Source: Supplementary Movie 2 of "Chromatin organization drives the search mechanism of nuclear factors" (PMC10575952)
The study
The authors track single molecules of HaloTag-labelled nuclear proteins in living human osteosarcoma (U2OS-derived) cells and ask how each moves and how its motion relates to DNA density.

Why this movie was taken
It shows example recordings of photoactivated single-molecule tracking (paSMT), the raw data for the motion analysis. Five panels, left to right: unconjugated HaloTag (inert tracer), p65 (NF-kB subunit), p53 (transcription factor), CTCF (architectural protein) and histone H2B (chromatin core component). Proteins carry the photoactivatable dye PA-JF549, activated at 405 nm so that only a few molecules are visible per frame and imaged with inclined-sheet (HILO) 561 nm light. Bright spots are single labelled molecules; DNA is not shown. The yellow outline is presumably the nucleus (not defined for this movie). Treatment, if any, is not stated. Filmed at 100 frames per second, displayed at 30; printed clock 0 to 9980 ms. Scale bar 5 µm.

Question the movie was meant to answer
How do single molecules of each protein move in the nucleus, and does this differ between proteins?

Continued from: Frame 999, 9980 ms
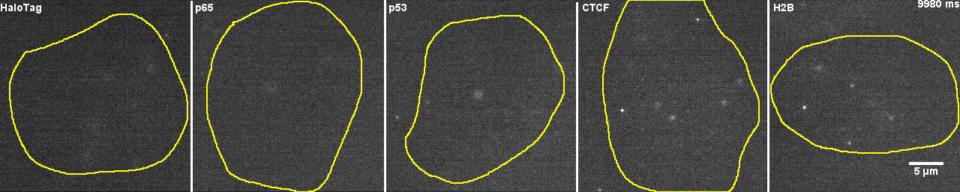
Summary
Nuclear proteins search by diffusing through crowded nucleoplasm and stop when they bind, so a molecule's dwell reports its state. CTCF was anchored most consistently: its first molecule held one site from 0 to about 1100 ms, another was present almost without a break from 2060 to 5040 ms, and several held to 9980 ms. H2B mostly behaved as a nucleosomal histone should, with fixed molecules at 1020–1280, 3080–3500 and 7920–9980 ms, although a few wandered. p53 mixed sustained dwells (0–760, 1600–2120, 4760–5160 ms) with relocation and creeping, and one molecule appeared to stop after moving and then held from 7080 to 7400 ms. p65 was mostly slowed, but showed probable binding at 2760–3760, 5880–6560 and 9440–9860 ms; its dwell at 7520–7960 ms was looser. Free HaloTag mostly relocated or streaked (1080 ms), as expected of an unbound tracer, with occasional stationary spots (6520–7440, 7520–7680 ms). No nucleus changed its behaviour in a clear, directed way. Fluctuating spot numbers probably reflect dye activation, bleaching and focus rather than changes in protein abundance.

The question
The movie answers this partly. The proteins differ in how they divide their time. Over 20 ms the typical followed molecule moved about 0.8 µm for HaloTag (an underestimate, since longer jumps cannot be linked), 0.2 µm for p65 and p53, and 0.05–0.07 µm for CTCF and H2B. About three quarters of CTCF localisations and half of H2B's belonged to stationary runs, against roughly one in six for p53 and p65 and fewer than one in ten for HaloTag. This ranking agrees with other tracking in the same cell type, where H2B is overwhelmingly bound, CTCF largely bound and nuclear HaloTag overwhelmingly free (PMC5809147), and with the brief binding reported for p65 (PMC6353211) and p53 (PMC5567047). The clearest support by eye comes from 1000–1100 ms, where HaloTag streaks while a p53, CTCF and H2B molecule hold position. The movie cannot give reliable diffusion coefficients, bound fractions or residence times: there is one nucleus per protein, the fastest molecules cannot be linked securely, and dye loss looks like release. Without a DNA image, it cannot relate motion to DNA density.

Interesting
Some molecules reappear near earlier positions: p65 stays around one interior site from 8100 to 8900 ms, close to where another dwelt at 5880–6560 ms, and CTCF lights within about 0.5 µm at 0 and 5160 ms. For p65 and CTCF, such returns are no more frequent than when positions are randomly shifted by about a micron, so chance suffices; p53 returns about twice as often as chance, which blinking could explain. Confidence in true rebinding is low. Fixed-cell blinking controls and DNA-binding mutants would help.

Some H2B molecules wander, most plainly one bright spot from 7600 to about 8240 ms, which moves about 0.3 µm every 20 ms, several times more than fixed H2B. Mostly one bright spot is present at a time and its path is nearly continuous, so alternating neighbours are unlikely, though the spot after a gap near 8020 ms may be another molecule. It may be a histone awaiting incorporation; confidence is moderate. Blocking new histone synthesis, or pulse-labelling old and new H2B, should change the mobile fraction if this is right.

HaloTag, though inert, sometimes stays put, once dimly for about 900 ms (6520–7440 ms). Crowding, nonspecific sticking or background could be responsible. The separate haze near the nuclear edge keeps about the same brightness from start to end, so it is probably background or stuck dye rather than a tracer molecule. Dye-only cells, a differently sized tracer and simultaneous DNA imaging could separate these.

